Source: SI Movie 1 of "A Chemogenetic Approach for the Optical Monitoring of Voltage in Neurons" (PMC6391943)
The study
The authors attach synthetic Nile Red dyes to a small, genetically encoded protein tag on the outer cell surface, and test whether the tethered dyes can serve as optical indicators of membrane voltage in cultured cells and neurons.

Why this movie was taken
It tests the tagged probe in a non-neuronal cell whose voltage is set by the experimenter. A HEK293T cell expresses the ACP tag on its surface through a GPI anchor, and the tag is labelled with CoA-PEG11-NR (Nile Red on an 11-repeat PEG linker; the labelled product is called STeVI1). The cell is patch-clamped, held at -60 mV and given 500 ms square voltage steps of various magnitudes, from -120 to +80 mV. Single greyscale panel; brightness is Nile Red fluorescence (emission 570-640 nm, epi-fluorescence microscope). The related figure was recorded at one image every 5 ms; the printed clock runs from 0 to 8.175 s. The frames shown carry no scale bar and no mark of step timing.

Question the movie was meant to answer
Does the fluorescence of the tethered dye change when the membrane voltage is stepped, and if so, how and where in the cell?

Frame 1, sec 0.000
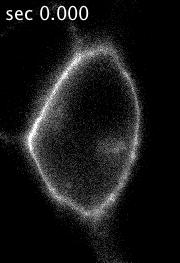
The HEK293T cell carries its voltage sensor on the outside: a GPI lipid holds the ACP tag in the outer leaflet, and a flexible PEG chain links the tag to Nile Red. In other work Nile Red is nearly dark in water and bright in lipid, so the tether probably lets the dye dip into the outer leaflet, where it would sit within the field across the membrane. That field is strong, because tens of millivolts drop over only a few nanometres. HEK cells have few voltage-gated channels of their own, so the patch clamp sets the potential, and the steps ask whether the dye's emission follows it, perhaps by an electrochromic shift.

At the start the cell is presumably at its -60 mV holding potential, though no step is marked. The probe outlines the cell as a continuous bright rim around a much darker interior, as expected of dye confined to the surface. One flank and its corner are brighter, probably because more membrane is stacked or seen edge-on there. Faint processes extend from the corners. The weak patch inside could be out-of-focus surface membrane, which epi-fluorescence does not reject, or some internalized probe. A single frame gives only the baseline and cannot show voltage sensitivity.

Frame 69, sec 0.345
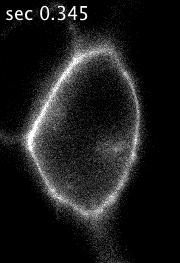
The probe on the HEK cell's surface switches to a brighter state almost at once: between 0.060 and 0.075 s the rim gains about 13% on the movie's display scale, and to 0.345 s it then creeps up by only about 1% more. The gain is shared by every part of the rim, the processes and the interior haze, while the cell keeps its shape. Such a sudden, shared change suggests that each dye molecule is sending more light into the detected band; delivery of new probe or membrane movement could not act so widely within 15 ms.

The clamp is the likely cause, since a compact cell should reach nearly the same potential all over within milliseconds. The authors report that hyperpolarization brightens this probe, so the membrane has probably been stepped negative to -60 mV. Slow settling of the illumination would not produce so sharp an edge, although it could add the later creep. A return to the starting level about 500 ms after the jump would confirm a step. The weak interior patch stays put, which does not separate out-of-focus membrane from internalized probe.

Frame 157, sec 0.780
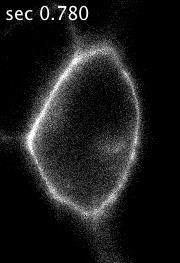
The tethered dye on the HEK cell's surface falls back and then brightens again, so the first bright phase was a reversible response. The rim stays bright to 0.555 s, drops by about 11% within 15 ms, remains weaker until 0.765 s, and jumps up again by about 8% at 0.780 s. The bright phase lasted about 0.49 s, which matches a 500 ms clamp step, and the rest between steps was about 0.2 s.

A lamp still settling would not drop abruptly on the step's schedule, so the membrane potential is the likely cause. The authors report that hyperpolarization brightens the probe; the second rise is therefore probably another negative step, and it looks smaller than the first.

The rest level is about 3% above the level at the start, so a slow upward drift runs beneath the steps. The outline is steady, and the signal neither bleaches visibly nor leaves the surface, as expected for a lipid-anchored tag over less than half a second.

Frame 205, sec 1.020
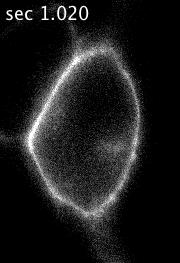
The HEK cell's membrane is probably being held at a second negative potential, because the tethered dye keeps the raised brightness it reached at 0.780 s. To 1.020 s the rim stays about 8% above the preceding rest level, with only about 1% of variation. The dye therefore neither relaxes nor adapts while the clamp holds, as expected if its emission follows the membrane field directly.

The plateau is lower than the first bright phase although the rest level beneath it has risen slightly. The simplest reading is a smaller hyperpolarization. In other work, electrochromic dyes can change by tens of percent per 100 mV (about 0.5% per mV for ANNINE dyes under favourable excitation, PMC6646528), so a change of this size is plausible for a step of some tens of millivolts. The noise in each short exposure hides it along any small stretch of rim, but it is clear when the whole rim is taken together.

The weak interior patch also holds its place. A quarter of a second is too short for most endosomes to move visibly, so its origin stays open.

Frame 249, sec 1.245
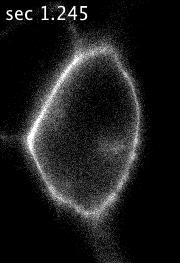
The HEK cell's tethered Nile Red still holds its raised emission, so the clamp is probably still at the second negative step. From 1.020 to 1.245 s the rim varies by about 1%, and the bright flank and interior patch keep their places. This bright phase has now lasted about 0.47 s, just short of the 500 ms step length.

A steady level through nearly the whole step argues that the dye does not reorient slowly or leave the membrane in response to the field. The slight upward creep within the plateau also appeared in the first bright phase and between rest levels, so it probably belongs to a slow change in illumination, focus or cell position and not to voltage. No bleaching stands out.

If the phase is a step, the whole rim should dim together within the next few hundredths of a second.

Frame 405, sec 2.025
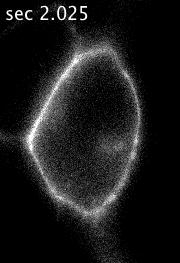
The HEK cell's membrane goes back to its holding potential and then probably through a third, still smaller negative step. The tethered dye dims by about 8% across the rim between 1.260 and 1.290 s, rests for about 0.2 s, brightens by about 4-5% between 1.470 and 1.500 s, and falls again between 1.980 and 1.995 s. That bright phase lasted about 0.49 s, the length of a clamp step, so the weaker look at 2.025 s is a true return and not flicker.

The successive brightenings, about 13%, 8% and 4%, shrink in nearly equal decrements. This suggests that the clamp is climbing toward -60 mV in equal increments and that the dye responds almost in proportion to voltage. Both are inferences, since no voltage is marked, but bleaching or uptake of the probe would not produce such paired edges.

The rest level keeps rising slowly, and by different amounts around the rim, so some of that rise probably comes from a slight change in focus or cell position. The outline and interior patch barely change during the steps themselves.

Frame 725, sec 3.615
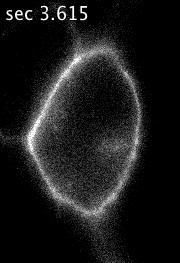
The tethered Nile Red first shows no response for about 0.9 s and then reverses the sign of its response. From 1.995 to 2.895 s the rim only creeps upward by about 2%; at the spacing of the earlier steps, one step was due from about 2.19 to 2.69 s, yet the level during that time differs from its surroundings by only about 0.2%. A step from -60 mV to -60 mV would look like this, because the field across the membrane would not change.

Between 2.895 and 2.910 s the whole rim then dims by about 4%, stays weaker for about 0.5 s, and recovers between 3.390 and 3.420 s. The authors report that depolarization dims this probe, so the clamp has probably passed the holding potential and made its first depolarizing step. Brightening on one side of -60 mV and dimming on the other argues strongly for the membrane field and against bleaching, which could only dim. At 3.615 s the rim is partway through another drop.

The diffuse interior patch holds roughly its place, so it could still be out-of-focus membrane or a stationary internal pool.

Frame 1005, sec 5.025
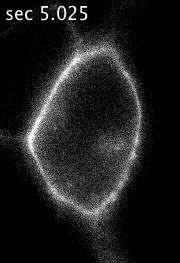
The HEK cell's surface probe dims and recovers twice, as expected if the clamp steps the membrane to two more depolarized potentials. The rim weakens by about 7% from 3.63 to 4.11 s, recovers for about 0.2 s, weakens by about 10% from 4.335 to 4.82 s, and is bright again from 4.83 to 5.025 s. Both dim phases last close to 500 ms, and their starts are about 0.7 s apart. The second is deeper, so the steps probably continue to grow, and the dye grades its signal with voltage and does not simply switch on and off.

Recovery to nearly the same rest level each time argues against bleaching or loss of probe, and the breadth of the change suggests that each Nile Red sends less light into the detected band while the membrane is depolarized. The sign follows the authors' report that depolarization dims the probe.

The cell has not visibly reshaped. Its outline shifts only slightly and gradually, through dim and bright phases alike, so slow drift of the cell or pipette is more likely than a voltage-driven movement. The interior patch stays nearly in place.

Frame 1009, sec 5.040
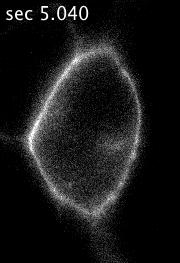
The dye on the HEK cell's surface emits less light within just 15 ms, marking the onset of another clamp step. The rim, the bright flank and corner, the lower process and the interior haze all weaken together, by about 14% for the rim as a whole, while the outline stays the same. Bleaching, uptake or loss of probe could not act this fast. A clamped cell can change potential within milliseconds, and a dye sitting in the membrane field could follow.

The preceding bright phase, from about 4.83 to 5.025 s, lasted only 0.2 s, so it was a rest at the holding potential and this drop is a step away from it. The authors report that depolarization dims the probe, which makes this a depolarization, and its depth exceeds that of the two preceding dimmings. The drop is complete from one image to the next, so the dye and the clamp together settle within about 15 ms; this sampling cannot show a faster time course.

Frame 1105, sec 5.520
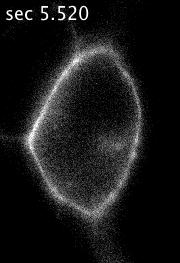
The Nile Red on the HEK cell's surface stays at the weaker level it reached at 5.040 s, so the membrane is probably being held at one depolarized potential. To 5.520 s the rim, bright flank and lower process vary by only about 1%, with no recovery and no further decline. Progressive bleaching would have continued to dim the cell, and a dye that slowly reoriented or left the membrane would have drifted; neither is seen.

The plateau has lasted 0.48 s, which is just short of one step and in line with the earlier dim phases. The dye should therefore brighten again within about 20 to 30 ms. The outline and interior patch barely change, so neither swelling nor probe uptake is evident, and the weaker emission needs no movement of the membrane.

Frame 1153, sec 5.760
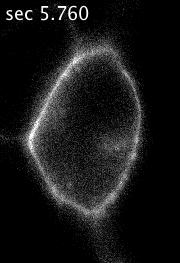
The Nile Red on the HEK cell's surface recovers its stronger emission as the clamp step ends, then weakens again as the next one begins. The rim brightens between 5.520 and 5.550 s, stays bright to 5.730 s, and drops by about 16% by 5.760 s. The preceding dim phase lasted about 0.5 s, which matches the step length, and the rest between steps was again about 0.2 s.

The new dim level is lower than the last one, while the rest level between them is nearly unchanged. The growing depth therefore reflects a larger response and not accumulated bleaching. The authors report that depolarization dims the probe, so the clamp is probably reaching more positive potentials with each step. The cell's outline stays essentially fixed, so the membrane need not move for the dye to change.

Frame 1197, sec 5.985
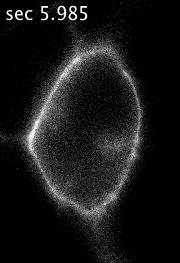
The tethered Nile Red on the HEK cell's surface shows no change larger than flicker between 5.760 and 5.985 s. The rim, bright flank and corner, lower process and interior haze all stay close to their 5.760 s strength, with no return to the brighter level. A membrane clamped at a steady depolarized potential would hold the dye's emission like this, and about 0.24 s of a 500 ms step has passed.

The last four dim phases began about 0.7 s apart, so the clamp is running a regular programme and the dye follows each edge of it. The flat level between edges shows no adaptation that would suggest the probe being driven out of the membrane. The next shared recovery should come near 6.25 s. The stable outline still argues against movement or swelling as the cause of the weaker signal.

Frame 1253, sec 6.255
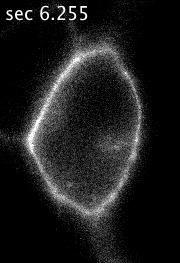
The tethered Nile Red on the HEK cell's surface regains its stronger emission on the schedule expected of a 500 ms clamp step. The rim, bright flank and corner, and interior haze stay weak to 6.240 s, then brighten together within 15 ms, by 6.255 s. This dim phase lasted about 0.5 s, like the ones before it, and its end had been predicted. Lamp flicker or drift would have to mimic the step length and spacing repeatedly, so voltage is much the likelier cause.

The full return shows that each dye's emission changes reversibly, presumably with the membrane field, with little probe lost or bleached. The rim dims and recovers as a whole, as expected if the compact cell is nearly isopotential. The dimming fits the authors' report of a decrease on depolarization. At the roughly 0.7 s spacing, the next drop should begin near 6.45 s.

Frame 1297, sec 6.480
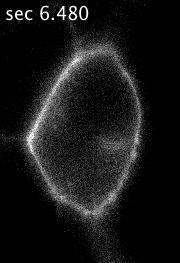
The clamped HEK cell's tethered Nile Red drops to a weaker emission again, at the time predicted from the spacing of the earlier steps. The rim, bright flank and interior haze stay strong to 6.450 s, then weaken together by about 19% within 15 ms, while the outline holds. The bright rest again lasted about 0.2 s. A repeating cycle of roughly 500 ms dim and 200 ms bright is hard to explain by lamp drift or bleaching, and fits the dye following clamp steps away from -60 mV.

This is the deepest dimming so far, and each of the preceding ones was deeper than the last. Together with the earlier brightenings that shrank to nothing, this fits a clamp that climbs from -120 toward +80 mV, with larger depolarizations giving larger effects. The order of the steps is inferred from the brightness, not marked in the movie. Recovery should come near 6.95 s.

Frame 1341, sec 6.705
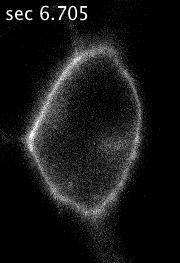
The tethered Nile Red stays at its weaker emission throughout this interval, so the clamp is probably holding a steady depolarized potential. From 6.480 to 6.705 s the rim, bright flank and corner, lower process and interior haze vary only by flicker, by about 1% for the rim as a whole, with no return to the brighter level and no further decline. About half of a 500 ms step has now passed.

The flat level also suggests that the dye settles quickly and then neither relaxes back nor keeps drifting. That fits a direct effect of the field on each dye better than slow movement of the probe within or out of the membrane, although a rapid tilt or shift of the dye would look the same at this sampling. The outline and interior patch keep their places. Recovery near 6.95 s remains the test.

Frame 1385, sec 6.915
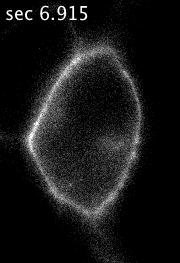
The clamped HEK cell's tethered Nile Red stays at its weaker emission to 6.915 s, with the rim, bright flank and corner, and interior haze varying only by flicker. This dim phase has now lasted about 0.45 s without an early recovery, still within one 500 ms clamp step, so a return near 6.95 s is due. The level neither sags nor creeps back, so the dye reports a steady membrane potential for as long as the clamp holds it, with little bleaching or reorientation in the membrane.

The faint speck just inside the lower rim has stayed at nearly the same place since the start. Its brightness above the surrounding haze does not change during this step, although the haze and the rim dim clearly. Dye in the clamped surface membrane should follow the step, so the speck is probably a small vesicle of internalized probe, whose membrane does not feel the clamp. The outline does not move.

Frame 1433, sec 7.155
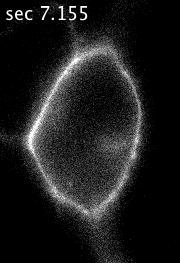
The clamped HEK cell's tethered Nile Red returns to its stronger emission, as expected if the membrane has gone back to its holding potential. The rim, bright flank and corner, lower membrane and interior haze brighten together between 6.945 and 6.960 s and stay strong to 7.155 s. The dim phase lasted about 0.5 s, which fits a step and agrees with the predicted return.

Repeated dim phases of matching length and growing depth make lamp drift very unlikely and support a field effect on each dye. The rest level comes back to within about 1% of the previous one, so bleaching contributes little. The diffuse interior haze brightens with the rim, so most of it is probably out-of-focus surface membrane. The brighter interior patch gains much less in proportion, and the extra light it adds above the haze rises by only about 5%; this suggests that the patch itself is largely internalized probe, which need not follow the clamp. The outline does not move. At the same spacing, the next drop should come near 7.17 s.

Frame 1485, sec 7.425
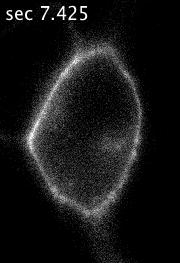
The clamped HEK cell's tethered Nile Red drops to its weakest emission so far, on the schedule set by the earlier drops. The rim, bright flank and corner, and interior haze weaken together between 7.155 and 7.170 s, by about 21% for the rim, then vary only by flicker to 7.425 s, so the whole surface again follows a clamp step. The bright rest lasted about 0.2 s, and the drops remain about 0.7 s apart. The extra depth relative to the previous dimming is small, about 2%, so the response may be flattening slightly at the most positive potentials.

The dimming need not mean that each dye emits less in total. The field could shift its absorption or emission spectrum, so that it is excited less well or sends less light into the 570-640 nm band; one emission band cannot separate these. The faint speck inside the lower rim stays put and keeps its strength above the haze, which suits a stationary vesicle better than a fold of the surface membrane. A 500 ms step should end near 7.66 s.

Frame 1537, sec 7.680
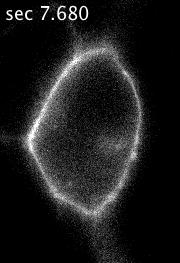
The clamped HEK cell's tethered Nile Red regains its stronger emission, as expected if the membrane has returned from a step to its holding potential. The rim, bright flank and corner, and interior haze stay weak to 7.650 s, then brighten together by 7.680 s. This dim phase lasted about 0.5 s, again matching a step and ending when predicted.

The lower process recovers with the body, and by at least as large a fraction. Its own well-defined profile brightens against a dark background, so scattered light from the body is an unlikely cause. If it belongs to this cell, a short process should be nearly isopotential with the body. It could instead be a neighbour's, since in other work paired HEK293 cells are commonly coupled through endogenous connexin channels (PMC11346430), although a coupled neighbour would probably feel only part of the step.

The repeated reversals without obvious loss of signal suggest that the dye stays in the membrane and is little bleached. The outline holds. If the series continues, the next drop should come near 7.87 s.

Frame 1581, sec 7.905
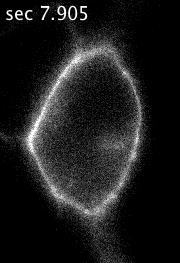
The clamped HEK cell's tethered Nile Red stays at its stronger emission to 7.905 s, so the membrane is probably still at its holding potential. The rim, bright flank and corner, and lower membrane vary only by flicker. The dye thus reached its bright level promptly and shows no visible slow tail, as expected if emission follows the field directly.

The next drop, due near 7.87 s, has not arrived. This rest has lasted about 0.23 s, slightly longer than the earlier rests of about 0.2 s. The last and deepest dim phase was therefore probably the end of the series, perhaps the step to +80 mV if the clamp has been climbing, though that order remains an inference. The outline holds throughout.

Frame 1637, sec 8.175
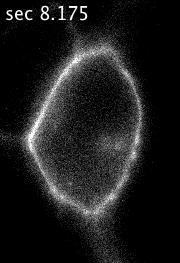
The clamped HEK cell has finished its step series and is probably resting at its holding potential, because the tethered Nile Red shows no further drop. From 7.905 to 8.175 s the rim, bright flank and corner, and lower process vary only by flicker. This bright rest has lasted about 0.5 s, more than twice the earlier ones. The dye is within about 2% of its highest rest level, so seven dimmings left little bleaching or probe loss.

The record fits eleven steps at about 0.7 s spacing: three brightenings of decreasing size, one slot without a change, and seven dimmings of increasing size. That is what a clamp climbing from -120 to +80 mV in 20 mV increments would give, with the empty slot at -60 mV. The voltages are inferred, but the range matches the protocol and the signs match the authors' report, so the dye's emission very probably grades with membrane potential on both sides of rest.

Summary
The clamped HEK293T cell carries Nile Red tethered to ACP in the outer leaflet, so the dye can sense the membrane field while the pipette sets the voltage. The whole rim runs through a regular series of phases of about 0.5 s, about 0.71 s apart, with rests of about 0.2 s. Three brightenings come first and shrink (about 0.07–0.56, 0.77–1.27 and 1.49–1.99 s; roughly +13, +8 and +4%). The fourth slot, near 2.2–2.7 s, shows no change. Seven dimmings then grow (starting near 2.90, 3.61, 4.33, 5.03, 5.74, 6.46 and 7.16 s; roughly -4, -7, -10, -13, -16, -19 and -21%). This is what eleven steps from -120 to +80 mV in 20 mV increments would give, with the empty slot at -60 mV. The cell stayed bright after 7.68 s, probably at its holding potential.

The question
Yes: the dye's fluorescence very probably follows voltage. It brightens for steps on one side of the holding level and dims on the other, which bleaching or lamp drift cannot do, and the authors report the same signs: decrease on depolarization, increase on hyperpolarization. The change is reversible, graded and nearly proportional, with slight flattening at the positive end, and most edges are complete within 15 ms (all within about 30 ms). It is shared by the whole rim and the processes, and the diffuse interior haze follows. If the step voltages are as inferred, the rim changes by about 15–20% per 100 mV on the display scale; the dark level and some saturation of the bright flank make that approximate. The step order is inferred, because no voltage is marked, and kinetics faster than the sampling cannot be read here.

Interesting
First, the interior holds voltage-insensitive light. The patch's extra brightness above the haze falls by only about 6% in the largest step, and the small specks' hardly at all, while the haze around them falls by about 25%. They are therefore probably internalized probe in vesicles, with fairly good confidence. An unclamped membrane lying above or below the cell could also do this; confocal sections or an endosome marker would tell.

Second, the lower process dims and brightens with the body, by at least as large a fraction. Its own sharp profile makes scattered light unlikely. It probably belongs to this cell, or to a neighbour strongly coupled by gap junctions, which paired HEK293 cells commonly form (PMC11346430). A cytoplasmic dye in the pipette and a gap-junction blocker would separate these.

Third, the cell drifts slowly: the lower flank near the bright corner moves inward and the opposite flank outward, by about 1% of the cell's size, and the lower specks shift the same way. This looks mostly like displacement of the cell body, perhaps by the pipette, and not reshaping. The rest level also rises by about 10% over the first 3.5 s, unevenly around the rim, so a small focus change probably contributes. Refocused or unstepped clamped cells would test this.

